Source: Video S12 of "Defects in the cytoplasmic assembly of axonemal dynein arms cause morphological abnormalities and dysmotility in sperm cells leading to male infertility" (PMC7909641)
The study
The authors examine men with primary ciliary dyskinesia who carry mutations in genes for dynein axonemal assembly factors, proteins that help build the dynein motor complexes in the cytoplasm before delivery to cilia and flagella. They compare sperm flagella and respiratory cilia by video microscopy, immunofluorescence and electron microscopy.

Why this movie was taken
It is one of a set of high-speed video recordings of sperm from a healthy control and from affected men. This one shows sperm of individual OP-516, who has two different mutations in LRRC6 (p.Trp210Cysfs*12 and p.Asp146His). Liquefied human ejaculate (10 µl) was viewed at 37°C with a Nikon inverted microscope at 20x or 40x (which one is not stated for this movie). It is a single greyscale transmitted-light panel with no fluorescent marker. The file has 66 frames; frame interval and playback speed are not given, and there is no printed clock or scale bar.

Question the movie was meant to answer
Do the sperm of this man move, and if so, how do their flagella behave?

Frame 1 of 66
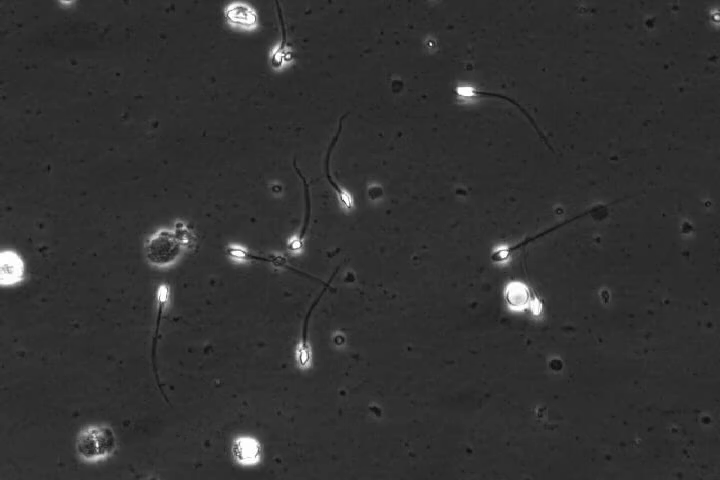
These are human sperm in liquefied semen, each with a compact head carrying the condensed nucleus and a flagellum built to propel it. In a normal flagellum, dynein arms along the nine outer doublet microtubules use ATP to slide neighbouring doublets. Coordinated switching of dyneins between sides of the axoneme turns that sliding into bends that travel toward the tip. The arms are preassembled in the cytoplasm, and LRRC6 is one of the factors needed for this. OP-516 carries a frameshift and a missense change in LRRC6, so the movie tests whether his flagella still have enough working motor to beat.

The germ cells have built sperm with tails: about nine are in view, and most of the flagella that can be traced look long and slender. That fits other work showing that an axoneme can elongate without its dynein arms (in mice lacking the related assembly factor ZMYND10, PMC5895051). Most tails are nearly straight or hold one shallow curve, but two neighbouring sperm near the middle of the group also have a second, opposite bend or hook toward the tip. Opposite bends along one tail are what a travelling wave looks like when frozen, so one frame cannot separate a stalled flagellum from one caught mid-stroke. The test is whether these bends move. The rounder cells are probably leukocytes or immature germ cells. Their displacement, and that of the debris, will help separate passive drift from swimming.

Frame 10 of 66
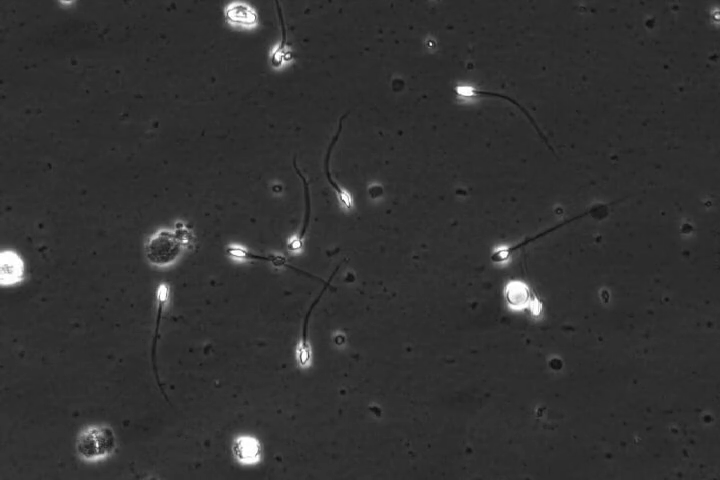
The flagella are not beating over this stretch. Each traceable tail keeps the curve it had at the start, and no bend starts at the neck or travels toward a tip. Mid-stroke capture is now less likely, because a beating tail should pass through several shapes, although with an unknown frame interval ten frames could span only a small part of a slow beat. The heads neither advance nor rock from side to side, so no measurable thrust reaches them.

Sticking to the glass alone would not explain this: a tethered sperm with working dyneins usually still lashes its free tail. The fixed curves probably reflect the passive stiffness of the axoneme and its outer dense fibres, without enough doublet sliding to bend them. That fits failed dynein arm assembly when LRRC6 is defective, but these images cannot show the arms, and dead or ATP-depleted sperm would look the same.

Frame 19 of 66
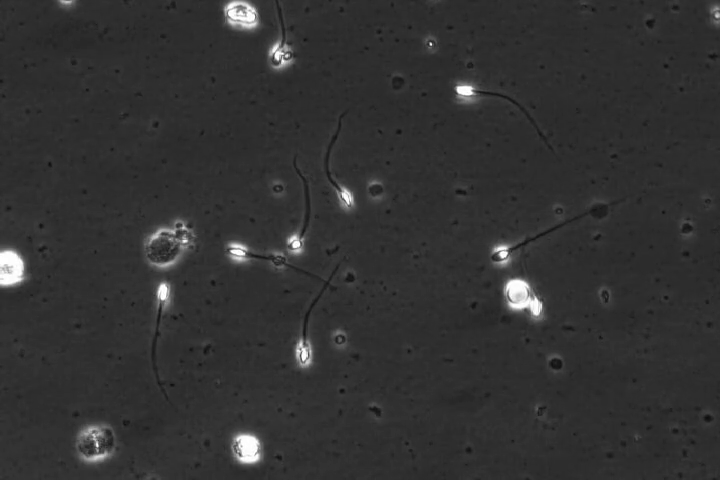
The flagella remain stalled, and no tail starts a bend or a twitch over these nine frames. The thin distal part of a flagellum is the easiest to bend because its outer dense fibres taper away, so even weak doublet sliding might be expected to show there, yet no sweep appears and the free tips shift by less than a tail's width.

A slow passive drift is now detectable. Two of the large round cells and many debris particles stay put, while another round cell, some small round bodies and several sperm creep in the same direction by a fraction of a tail's width. Cells without flagella move as far as the sperm do, so weak fluid flow past loosely settled cells is the likely cause, and the cells that stay put are probably stuck to the glass. The tails curve in different directions from cell to cell, which argues against this common current bending them. Each curve is probably the resting shape of that axoneme and its accessory fibres. This extends the case for motor failure across the visible sperm, but still cannot separate missing dynein arms from loss of viability or ATP.

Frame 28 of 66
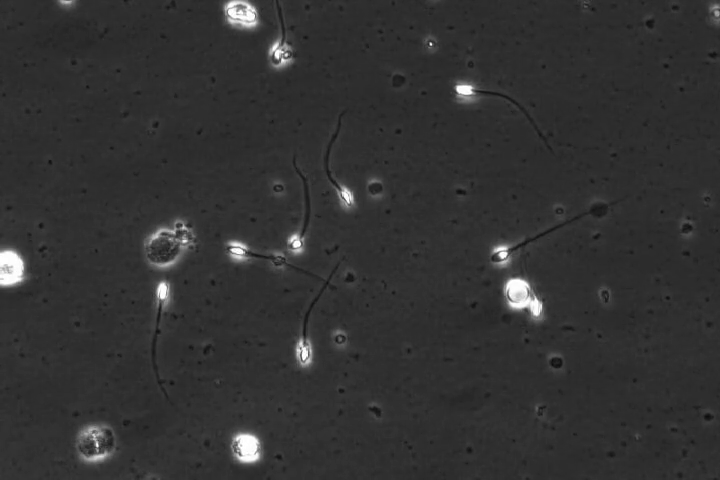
The flagella stay stalled, with no new bend or twitch over these nine frames. The slow drift continues, but it is not shared by the whole field: most sperm, one round cell and some debris creep on in one direction, while other round cells and a few sperm do not move. That pattern fits fluid carrying the loosely settled cells past those stuck to the glass, rather than a shift of the stage. The drifting sperm include cells facing opposite ways, so one goes head-first and others tail-first at about the same slow rate. A flagellum pushes its own head forward, so this is transport by fluid, not propulsion.

The two neighbouring sperm near the middle of the group keep their second, opposite bend or hook toward the tip. In a working flagellum, opposite bends like these would move away from the head as dynein activity switches sides. Here they stay at the same distance from the head, so they are not travelling waves. They are probably fixed distortions of the axoneme and its sheath, or a stalled, rigor-like state in which any remaining dyneins hold the doublets without cycling. The latter could also follow ATP loss, so the frames support immotility in every traceable sperm but not yet its molecular cause.

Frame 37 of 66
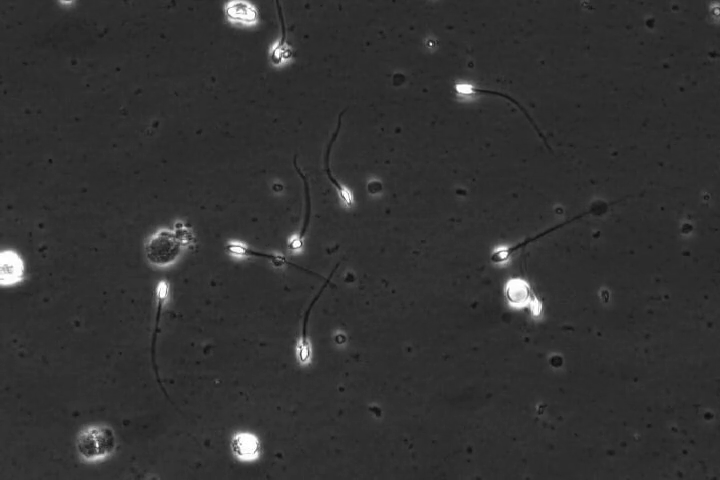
The flagella remain stalled: through these nine frames no tail starts a bend, and the opposite bends in the two neighbouring sperm stay at the same distance from the head. The loosely settled sperm and one round cell drift on together while the stuck cells stay where they are.

Two tails cross near their distal ends. Both of these sperm are drifting the same way, so the crossing travels with them and neither flagellum sweeps past or visibly deflects the other. Small round bodies overlie two other stretches of tail, but they are probably not attached. One stays in place while the tail beneath it drifts aside, and the other drifts while the tail beneath it stays still. These bodies are therefore unlikely to be retained cytoplasm or a load that holds the flagella down, and tails without such a body are equally still. A defect shared by the sperm remains likelier than local obstruction, though viability and ATP supply are still untested.

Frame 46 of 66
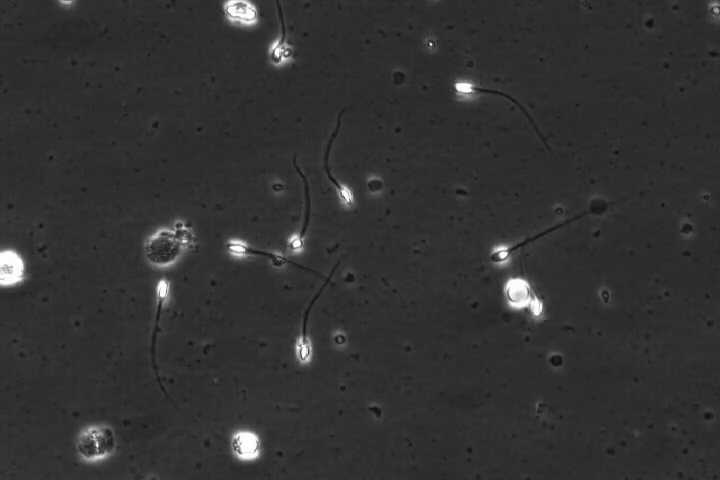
The sperm remain immotile: no flagellum starts a bend or twitch, and the only displacement is the slow one-way drift of the loosely settled cells. The paired opposite bends and the tail crossing also persist, so nothing suggests that the stalled axonemes are recovering.

The lack of beating across the group now weighs against intermittent activity. Sperm with reduced but working dyneins might pause and restart independently, so among several cells at least one could be expected to show a brief stroke. Human sperm commonly beat at roughly 10 to 20 cycles per second (about 20 in tethered cells, PMC5680276). In the healthy control recorded for this study, tails change shape within two to four frames, including those of sperm whose heads barely advance. If the two recordings ran at similar rates, which is not stated, the frames so far would be ample to catch a normal beat. The pattern fits a shared loss of motor function, as expected from failed LRRC6-dependent arm assembly, but cell death or ATP depletion is still not excluded.

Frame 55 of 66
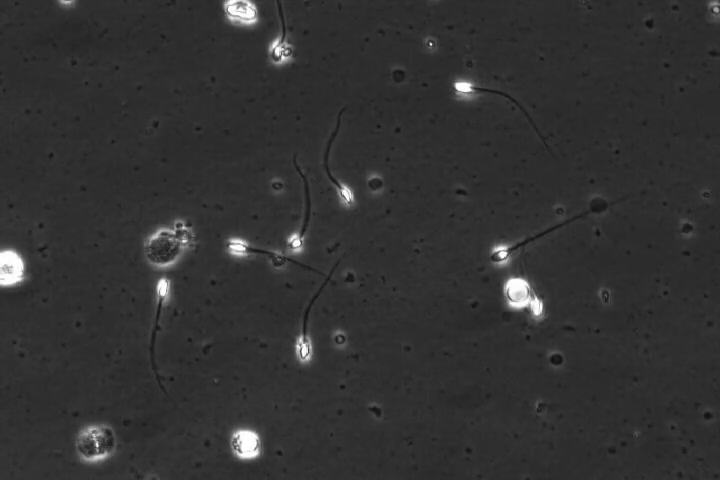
The sperm are still immotile. No flagellum starts a bend, and the paired opposite bends and the tail crossing keep their form. Six of the nine sperm keep creeping the same way, heads and tails together, whether the tail leads or trails, while the other three are held almost in place. The drifting tails tilt by only a degree or two and do not change their curves, so each sperm is carried like a stiff rod. Independent beating would not line up the motion of differently oriented cells in this way, so weak fluid drift is the likelier cause.

Uniform stillness does not by itself favour the LRRC6 defect, because a sample-wide loss of viability or energy would also stop every cell. Membrane-integrity staining would test for death. Adding ATP to demembranated sperm would help too: ATP-starved flagella with intact dynein arms should resume beating, while axonemes lacking arms should not.

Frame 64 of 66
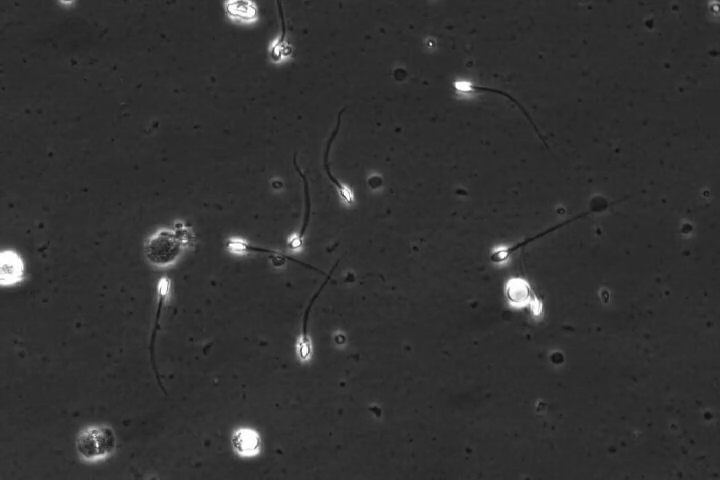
The sperm are still immotile: no flagellum starts a bend or twitch, the paired opposite bends and the tail crossing persist, and no head swims forward. The slow drift continues by less than a tail's width, and round cells and small bodies that have no motor move as far as the sperm, which supports the reading of weak fluid flow. A faint thread now shows beyond the tail crossing. It lies past a clump of debris, between specks that were already there, and lines up with neither tail, so it is probably a strand of debris coming into focus rather than a flagellar end.

So, within the recorded time, these sperm have tails but no visible beat. In respiratory cilia, men and women homozygous for one of this man's two variants, p.Asp146His, are known to lack both outer and inner dynein arms (PMC3602302), and an LRRC6 patient described elsewhere had immotile sperm with axoneme defects (PMC8467018). A similar loss here would probably leave no motor to slide the doublets. Such sperm could not swim to an egg, although their immotility alone says nothing about the DNA in their heads. Viability, ATP supply and the arms themselves remain untested here.

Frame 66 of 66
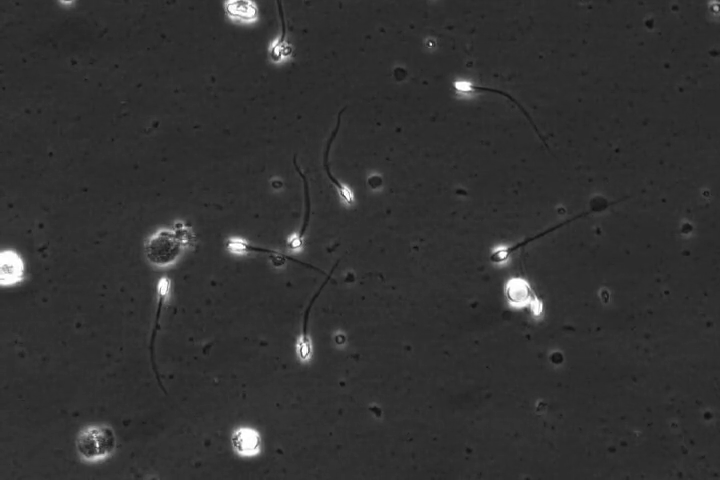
The sperm end the recording immotile: over these last two frames no flagellum starts a bend, no head moves, and the crossing tails keep their form. So short an interval adds little on its own, but it extends the unbroken stillness of the flagella.

The faint thread beyond the tail crossing stays in place and shows no continuity with either flagellum, as expected of debris.

For the question asked, the answer is that none of this man's visible sperm swims or shows a detectable beat during the movie. Their flagella hold fixed curves, as expected if defective LRRC6 left the axonemes without working dynein arms. That cause remains an inference: immunofluorescence or electron microscopy would have to show the arms missing, and a viability test would have to exclude dead cells.

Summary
A normal sperm flagellum bends when axonemal dyneins, powered by ATP, slide neighbouring doublet microtubules; alternating activity sends bends toward the tip. LRRC6 helps assemble these motors before delivery. About nine sperm are visible, and those with traceable tails hold the same curves from frame 1 to frame 66 (no real times are given). No bend starts or travels. In the healthy control recording, by contrast, tails change shape within two to four frames.

The only motion is slow drift. Six sperm creep in one direction by roughly one to two tail widths over the movie, as do a round cell without a flagellum and some debris, while three sperm and other round cells stay almost put, probably adherent. The drifting sperm include cells facing opposite ways, so one moves head-first and others tail-first: passive flow, not swimming. Small round bodies overlying two tails are probably unattached: one tail drifts off its stationary body, and the other body drifts across a still tail, both clear by frames 55–66. The drifting flagella tilt by no more than about three degrees and keep their curves, so they travel as stiff passive rods, consistent with missing motor function.

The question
The movie answers clearly that these sperm do not swim and show no detectable beat, within its unknown duration. The tail curves of seven traceable sperm stay fixed through every frame, apart from the drift, which frames 1 and 66 show best. A movement faster than the frame interval, or rarer than the length of the movie, cannot be excluded.

The movie does not answer why. Immotility fits failed dynein arm assembly from defective LRRC6: people homozygous for p.Asp146His lack both arms in respiratory cilia (PMC3602302). Death or ATP depletion would look similar. The movie shows neither the arms nor viability, and a few sperm from one man cannot establish how uniform the defect is.

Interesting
1. Two neighbouring sperm keep a second, opposite bend near the tip (frames 1–66). This could be a structural distortion or a rigor-like state with some dynein remaining. I am sure the bends are fixed, unsure why. Electron microscopy of the flagella, and adding ATP to demembranated sperm, would help distinguish these.

2. A small round body beside one sperm's neck shifts together with its head, unlike the bodies lying over the tails. It may be retained cytoplasm, suggesting incomplete sperm maturation, or attached debris; low confidence. Membrane and cytoplasmic staining, scored across many sperm and controls, would test this.

3. Round cells are numerous relative to sperm. They could be leukocytes, suggesting inflammation, or shed immature germ cells, suggesting disturbed spermatogenesis. I am confident they are common in this field, but one field may not represent the ejaculate. CD45 and germ-cell marker staining, with full semen counts, would identify them.

